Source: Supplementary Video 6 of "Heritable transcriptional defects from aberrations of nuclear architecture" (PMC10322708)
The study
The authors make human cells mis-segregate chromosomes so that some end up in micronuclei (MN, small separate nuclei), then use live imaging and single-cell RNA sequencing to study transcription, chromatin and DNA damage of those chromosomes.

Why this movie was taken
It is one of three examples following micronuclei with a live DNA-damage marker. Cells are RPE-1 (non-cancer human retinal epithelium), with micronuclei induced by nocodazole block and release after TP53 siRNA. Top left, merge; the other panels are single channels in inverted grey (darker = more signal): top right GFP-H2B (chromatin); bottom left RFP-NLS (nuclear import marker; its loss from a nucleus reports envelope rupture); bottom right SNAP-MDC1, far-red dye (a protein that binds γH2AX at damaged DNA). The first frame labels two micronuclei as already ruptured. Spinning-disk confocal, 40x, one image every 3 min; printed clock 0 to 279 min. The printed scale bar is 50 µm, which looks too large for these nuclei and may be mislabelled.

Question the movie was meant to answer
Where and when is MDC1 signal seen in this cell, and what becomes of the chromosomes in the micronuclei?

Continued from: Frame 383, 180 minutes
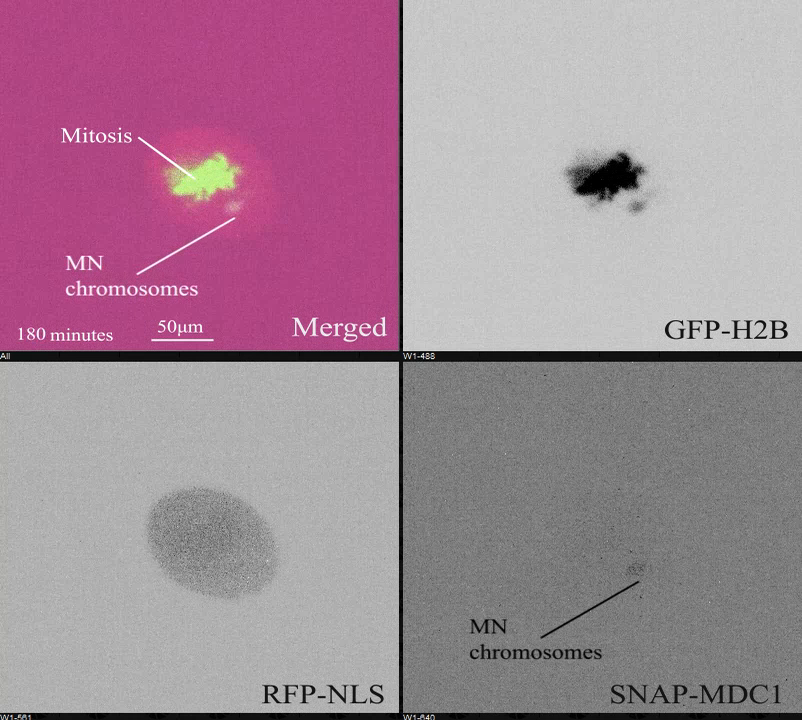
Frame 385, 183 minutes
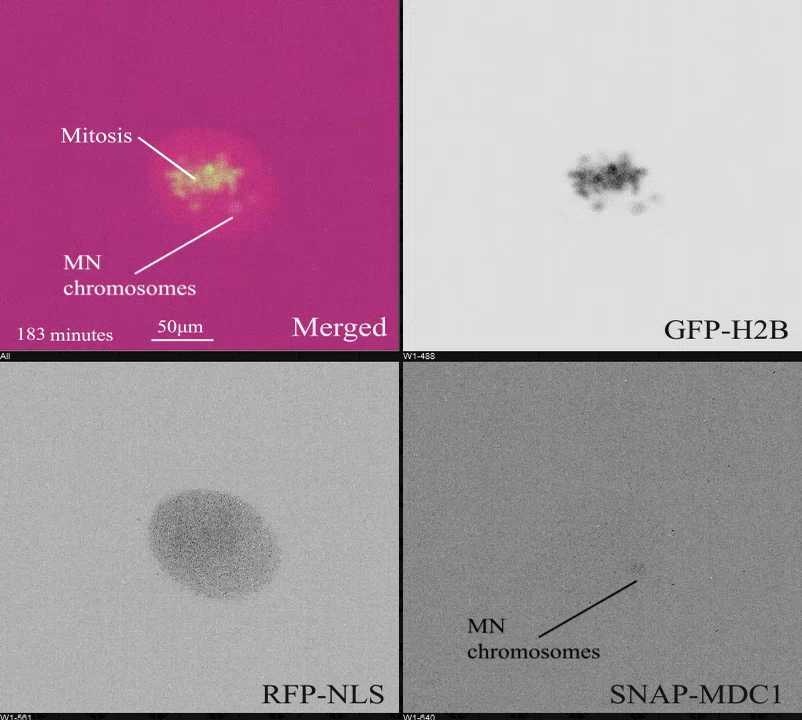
The cell is still in late prometaphase or metaphase, with its chromosomes not yet separated and several bodies outside the plate. The main chromosomes form a ragged bar with arms projecting from both faces and no split into two sets, so anaphase has not visibly begun. Their H2B looks paler mainly because the display is rescaled, not because they decondense. RFP-NLS still fills the rounded cell, so no nucleus has re-formed.

Besides the labelled micronuclear body, two other H2B bodies now lie off the plate on the same side. The faint one next to it sits where the haze of the smaller micronucleus was followed up to 180 minutes, so it is probably that micronucleus back in focus. The other lies beneath the opposite end, where a chromosome jutted out at 174 and left a bulge, so it is more likely an unaligned chromosome than a micronuclear fragment.

MDC1 still sits on the labelled body, and neither of the others shows a focus. The far-red display is rescaled at this point too, so its paler look cannot be read as MDC1 release. If the faint body is the second micronucleus, only one of the two carries detectable damage signalling.

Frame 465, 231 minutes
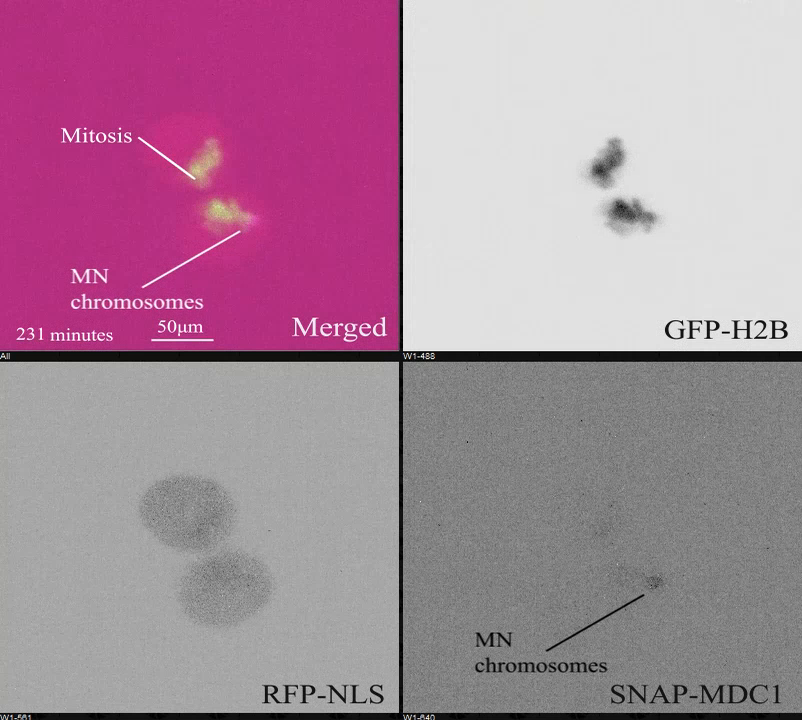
The cell completes chromosome segregation and divides, and the MDC1-marked micronuclear chromatin goes to one daughter. The main plate is still unsplit at 216 minutes; at 219 it opens into two sets linked along one edge, so anaphase begins about 63 minutes after RFP-NLS release. By 222 the sets are apart and the RFP-NLS outline is pinched between them, probably by an actomyosin ring; by 231 there are two rounded daughters. Another micronucleated cell in this study took about 36 minutes. A chromosome that aligned late may have held the checkpoint on, or imaging stress may have; the micronuclear chromatin is a weaker candidate, since in other RPE-1 work such chromatids recruit little MAD1 and do not prolong mitosis (PMC6051344).

The labelled body stays off the plate, then lies at the tip of the nearer set. The faint body taken for the smaller micronucleus is still beside it at 186 and gone by 189, having reached the plate, overlapped the larger body or left focus.

MDC1 on the labelled body creeps up from about 204 and jumps by 216, just before anaphase, while that body's H2B does not brighten. More MDC1 has therefore probably bound, through more γH2AX or new damage, rather than the body merely refocusing. It stays strong to 225. At 231 faint MDC1 haze covers both main sets and RFP-NLS only begins to gather there.

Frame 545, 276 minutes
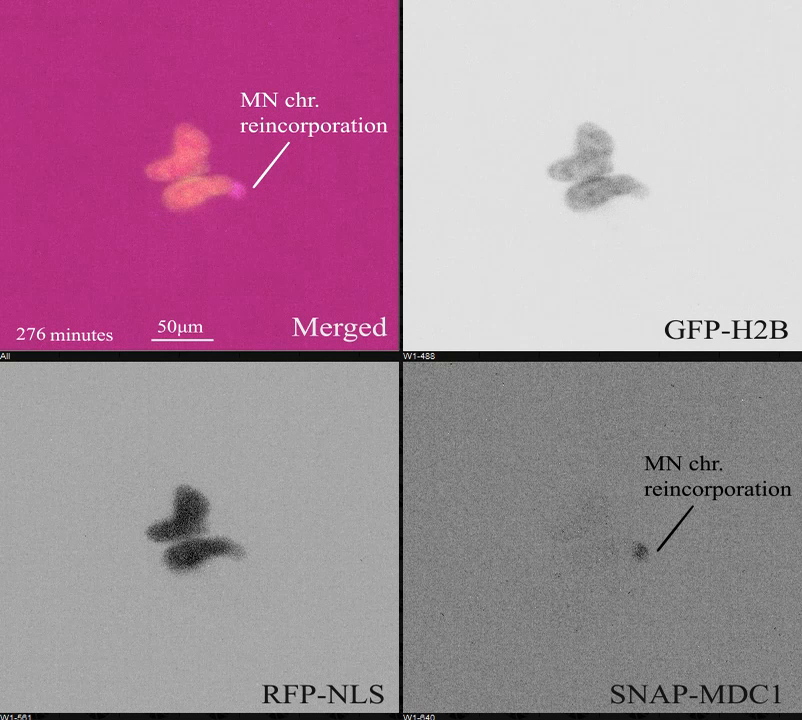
Both daughters leave mitosis and rebuild importing nuclei, and the damaged micronuclear chromatin is built into one of them, or at least into a lobe joined to it. Between 231 and 240 minutes RFP-NLS concentrates over both chromosome sets; the cytoplasm is nearly cleared by 249 and clear by 258, so sealed envelopes with working pores have re-formed. H2B becomes paler and spreads as chromosomes decondense.

The receiving nucleus draws out into a tail whose tip holds the MDC1 focus. RFP-NLS and H2B both run into that tip without a gap, declining smoothly from the main nucleus, so chromatin without detectable import since filming began is now probably compartmentalized again. The import marker reaches the tip as early as the nucleus beside it, which favours one shared envelope, although an abutting, resealed micronucleus could look similar at this resolution.

The MDC1 focus persists from 240 to 276, varying between time points with no lasting decline, while the main nuclei show only haze. Damage signalling therefore outlasts mitosis and passes to this daughter, as the long-lived micronuclei bodies described in other work do (PMC10307639); whether repair or transcription resumes cannot be seen.

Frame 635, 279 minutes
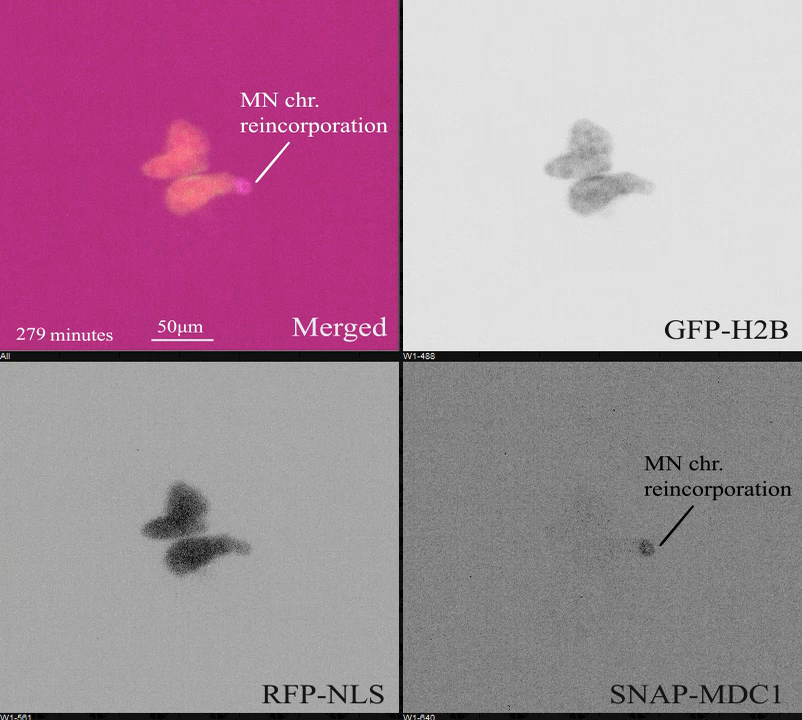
The two daughters are in early G1, and the MDC1-marked chromatin stays at the tip of one daughter's nucleus. In these last three minutes that nucleus only draws out a little further. Its tip is rounded, but the tail leading to it keeps nearly the same width, and RFP-NLS runs along it into the tip without a dip. That supports the authors' reincorporation label over a resealed micronucleus pressed against the nucleus, which only a membrane marker would exclude. Either way, this chromatin now sits in an importing compartment, unlike before mitosis.

The MDC1 focus fills the tip without spreading into the main nucleus, so the damaged chromatin probably remains a distinct territory rather than mixing in. The focus has lasted two hours since 159 minutes, which suggests γH2AX there is not quickly cleared. No second focus appears in either daughter. The smaller micronucleus, last traced at 186, has therefore left no detectable damage body; the authors count it as reincorporated, which cannot be followed here. Whether the damage predated mitosis remains unresolved.

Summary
An intact nuclear envelope concentrates repair proteins around DNA, whereas a ruptured micronucleus leaves its chromosomes in cytoplasm. Here both micronuclei lacked RFP-NLS from 0 minutes, never visibly regained it before mitosis, and showed no MDC1 focus, while the primary nucleus bent and folded without a detectable leak. Its chromatin condensed at 147 minutes, and by 156 envelope breakdown had released RFP-NLS through the cell. A faint MDC1 spot appeared on the larger micronuclear body at 159 and was clear at 162, while the main chromosomes and the smaller body gained no comparable focus. The larger body stayed off the plate, which was unsplit at 216, and its MDC1 rose shortly before anaphase began at 219. Chromosome sets were apart by 222 and two daughters were present by 231, with the MDC1-marked chromatin beside one set. RFP-NLS had reconcentrated by 240 and the cytoplasm was clear by 258, as importing nuclei re-formed. At 279 the MDC1 focus filled the tip of one daughter's drawn-out nucleus.

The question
The movie answers most of this. It is clear about where and when: MDC1 accumulates on the larger micronuclear chromatin, not during interphase or prophase (0 to 150 minutes) but after envelope breakdown (159 to 162), and it persists to 279. It also shows that this chromatin passes to one daughter and regains an RFP-NLS-filled compartment. It probably joins her nucleus, because RFP-NLS runs into the tip without a gap, although a resealed micronucleus pressed against it is not fully excluded. The smaller micronucleus can be traced, without MDC1, to 186; the authors count it as reincorporated without forming a damage body, but the frames do not show how. Interphase absence of MDC1 does not prove intact DNA, so the movie cannot say when the damage arose, nor whether it is later repaired.

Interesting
First, the MDC1 focus follows envelope breakdown within minutes, despite more than two hours of earlier rupture, and a second cell from the study shows the same order. Nuclear MDC1 may gain access to old damage, since other work finds CIP2A and TOPBP1 already on lesions in ruptured interphase micronuclei (PMC10307639), or new damage may form in mitosis. The timing is firm, the cause uncertain. Fixing cells just before and after breakdown for γH2AX, or tethering MDC1 in the cytoplasm, would separate these.

Second, MDC1 on that body roughly doubled relative to its H2B between about 200 and 219 minutes, then stayed confined to the tip of the new nucleus. Damage signalling may spread or grow in a long mitosis, and damaged chromatin may then resist mixing. I am confident of the rise and the confinement in this cell, not of their basis. Quantifying γH2AX and MDC1 together through mitosis, and lamin or membrane markers with photobleaching of RFP-NLS across the tail, would test this.

Third, anaphase came about an hour after breakdown, against about 36 minutes in a second micronucleated cell. The micronuclear chromatin itself may not be the cause: in RPE-1, misaligned chromatids from micronuclei recruit little MAD1 and do not delay mitosis (PMC6051344), though HeLa micronuclei with kinetochores do prolong it (PMC6679434). A late-aligning chromosome or phototoxicity could contribute. My confidence is low from one cell. Imaging MAD1 and CENP-A, inhibiting MPS1, and timing unmicronucleated neighbours would test this.

